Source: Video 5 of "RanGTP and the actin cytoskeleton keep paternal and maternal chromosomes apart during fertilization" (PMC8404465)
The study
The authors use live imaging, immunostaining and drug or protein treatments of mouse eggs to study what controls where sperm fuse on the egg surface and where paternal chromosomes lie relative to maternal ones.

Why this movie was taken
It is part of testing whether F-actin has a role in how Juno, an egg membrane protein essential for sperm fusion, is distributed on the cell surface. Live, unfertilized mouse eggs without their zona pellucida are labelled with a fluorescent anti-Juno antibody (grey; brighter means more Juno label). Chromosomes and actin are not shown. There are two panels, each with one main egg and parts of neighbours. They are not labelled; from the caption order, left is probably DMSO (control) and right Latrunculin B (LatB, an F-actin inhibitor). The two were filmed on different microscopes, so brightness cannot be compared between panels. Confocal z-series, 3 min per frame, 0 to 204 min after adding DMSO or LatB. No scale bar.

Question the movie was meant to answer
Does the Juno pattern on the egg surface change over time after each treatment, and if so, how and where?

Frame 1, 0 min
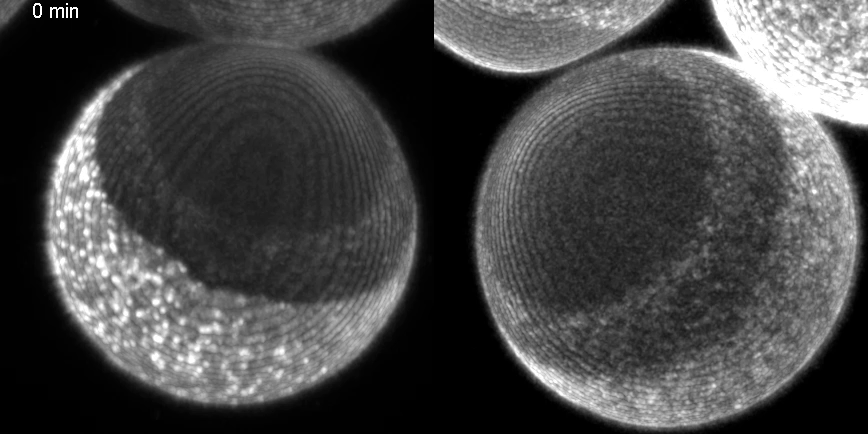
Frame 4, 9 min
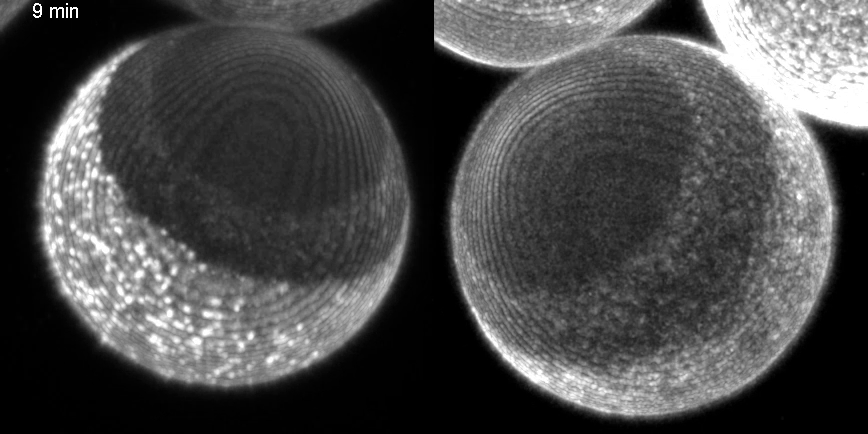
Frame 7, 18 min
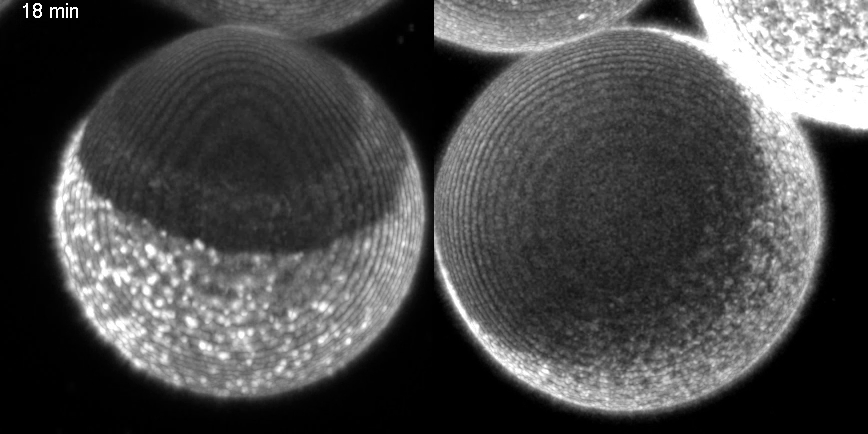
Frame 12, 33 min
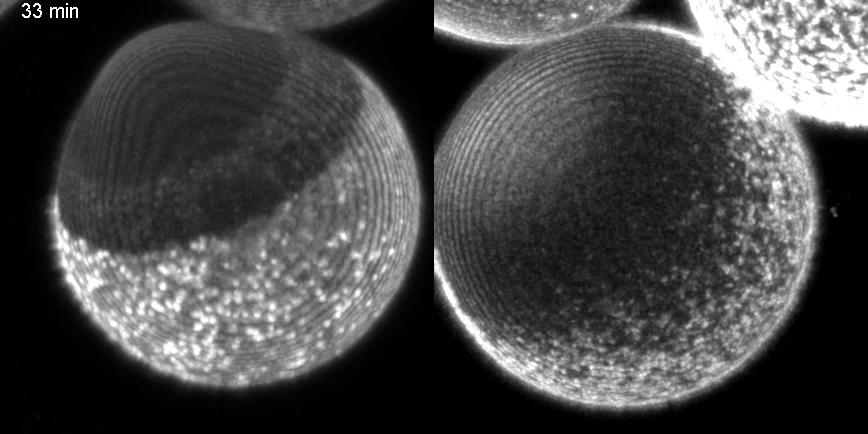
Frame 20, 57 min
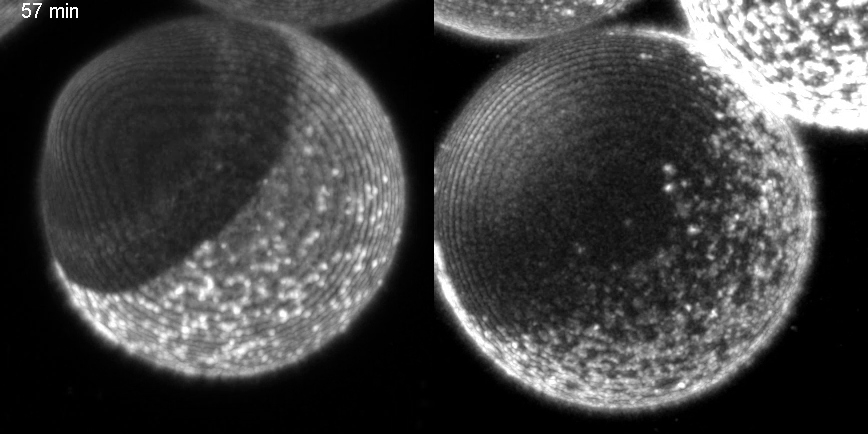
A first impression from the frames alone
The internal Juno pattern of the poor domain appears to invert after the band disperses. Seen: at 0 to 9 min a faint Juno band lies between two darker zones. It is gone by 15 min. From about 27 min the area on the far side of the domain becomes the brighter part, with a visible edge to a darker trough near the former band; this peaks around 39 to 45 min and then fades. Inference: band Juno may have spread poleward when local actin failed, or the subdivision of the domain may have reversed as the cap relaxed. This would be a fast, transient response of the sparse domain, ahead of and separate from the later clumping on the rich side. The egg also shifts sideways between 9 and 15 min, so a small roll or a change of sampled depth remains a rival explanation.

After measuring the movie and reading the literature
Juno briefly gathers over chromosomes after actin loss
In the one filmed mouse egg whose actin skeleton was dissolved, the faint sperm-receptor (Juno) label formed a smooth bright patch at the centre of the receptor-poor zone, peaking at about 40 minutes and then fading, although this zone is normally described as kept clear of Juno structures.

The egg surface over the maternal chromosomes is described as the zone without Juno structures (NA), ringed by a sparse zone (FA) and a dense zone. The first reader saw the sparse pattern invert after LatB. In the one filmed LatB egg (1 of 1) it does.

What has not been tested comes first. There is no neutral membrane dye, DNA or actin channel in this movie and no second filmed LatB egg, so why the pattern inverts, and whether Juno or membrane gathers, is open.

Seen. At 0-6 min the NA is uniform and a Juno band circles it at 45-50 deg. By 12-15 min the band is gone, as the paper reports. The centre then brightens and its surroundings darken: centre-to-rim ratio goes from 0.9-1.0 to 2.76 at 42 min and later falls. Uncorrected grey shows the same rise (1.12 to 2.31 at 39 min), but a less complete fade (1.52 at 204 min). The DMSO egg stays at 0.84-1.17 in 13 of 13 fitted frames; most frames at 45-72 min could not be fitted.

The patch is centred on the NA as fitted in the first four frames, a region that was already in view and not bright. That, more than tracking, argues against roll. Stepwise roll sums to about 9 deg over frames 8-16; tracking failed in several earlier frames and over longer intervals. Slice contours show no local slope change at 33-45 min and contour modulation scales with brightness, placing the signal on the surface.

The first reader's explanation is partly right. Signal appears to move poleward, but the band need not be the source: within 45 deg the 39 min total is 0.91 of the start, range 0.80-1.07. This is compatible with redistribution and does not prove it. Early pole brightening before the rim darkens leaves room for inflow from the band. The response is not clearly ahead of clumping, since grains appear on the rich side by 18-21 min.

Similar patches appear, undescribed, over DNA in Fig. 4A and as a sloping CD9 profile in Fig. 4C, which makes a one-egg accident less likely. The text and review passages read discuss discrete structures only. Ten searches found no other report.

Inferred. Actin may keep a smooth Juno/CD9 pool spread over the cap (about 50%). The main rival, membrane gathering as the bulge rounds up (about 30%), would brighten any surface label. A membrane dye plus DNA label in many LatB eggs would decide.

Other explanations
1. Bulk membrane, not Juno in particular (about 30%): the NA bulge relaxes and folded membrane gathers, so any surface label would brighten. FOR: contours irregular at 3-9 min, regular by 33-45 min; CD9 brightens too; the NA is wrinkled in untreated eggs (Fig. 3B). AGAINST: Fig. 4A merge looks redder (more Juno) there, but display scaling is unknown. Not excluded.
2. Antibody effect on live eggs, such as cross-linking (about 7%): label is conjugated anti-Juno on living eggs. AGAINST: smooth patch, and seen with anti-CD9 too, but that is also an antibody. Not excluded.
3. Roll (about 4%). FOR: about 9 deg summed roll; tracking failed in frames 1, 3, 4 and 7, and direct matches over 3-6 frames gave 2-11 deg at correlations of only 0.14-0.34; egg moves about 13 px in frames 4-6. AGAINST: the NA centre was in view and uniform at the start, and the patch sits on it.
4. Depth, slope or limb effect (about 4%). AGAINST: contours match; same radius at other azimuths is about 1.8x dimmer.
5. Signal inside the cell (about 5%). AGAINST: modulation scales with brightness.

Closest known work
Nearest opened: PMC8404465 (the source): same drug, label and egg; reports FA loss and spots. Left as new: the smooth patch, its centring on the NA, its rise and fall, and the depleted ring. PMC10450504 (opened, passages): Juno and CD9 in microvillar and microvilli-free membrane of untreated eggs; no actin-drug time course in the passages read. PMC8963852 (opened, passages): ERM/EWI knockdown in mouse eggs; no such redistribution found there. Inoue et al. 2020 (CD9 keeps Juno out of the actin cap): known only as cited in the source, not found by search, not read. PMC3072972 (not opened; abstract): Arp2/3 and the actin cap. Ten searches found no report of it; older closed papers on surface labels in cytochalasin-treated eggs could not be checked.

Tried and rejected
Roll, by rotation search with the DMSO egg as positive control, repeated in finer steps: stepwise matches are weak in frames 8-12 (r 0.21-0.31, next-best 0.13-0.14) and better later (to 0.63). Direct matching over 3-6 frames is unreliable (r 0.14-0.34). Shape, by contour radii. Intracellular haze. Saturation and bleaching. Pole error. Patch segmentation is unusable in frames 1-4 and after 28. DMSO border fits over 2.5 deg were dropped, including most frames at 45-72 min, so the control is not matched for that time. DMSO is compared in raw grey only, because the limb reference comes from the LatB egg; its limb-corrected profile rises outward.

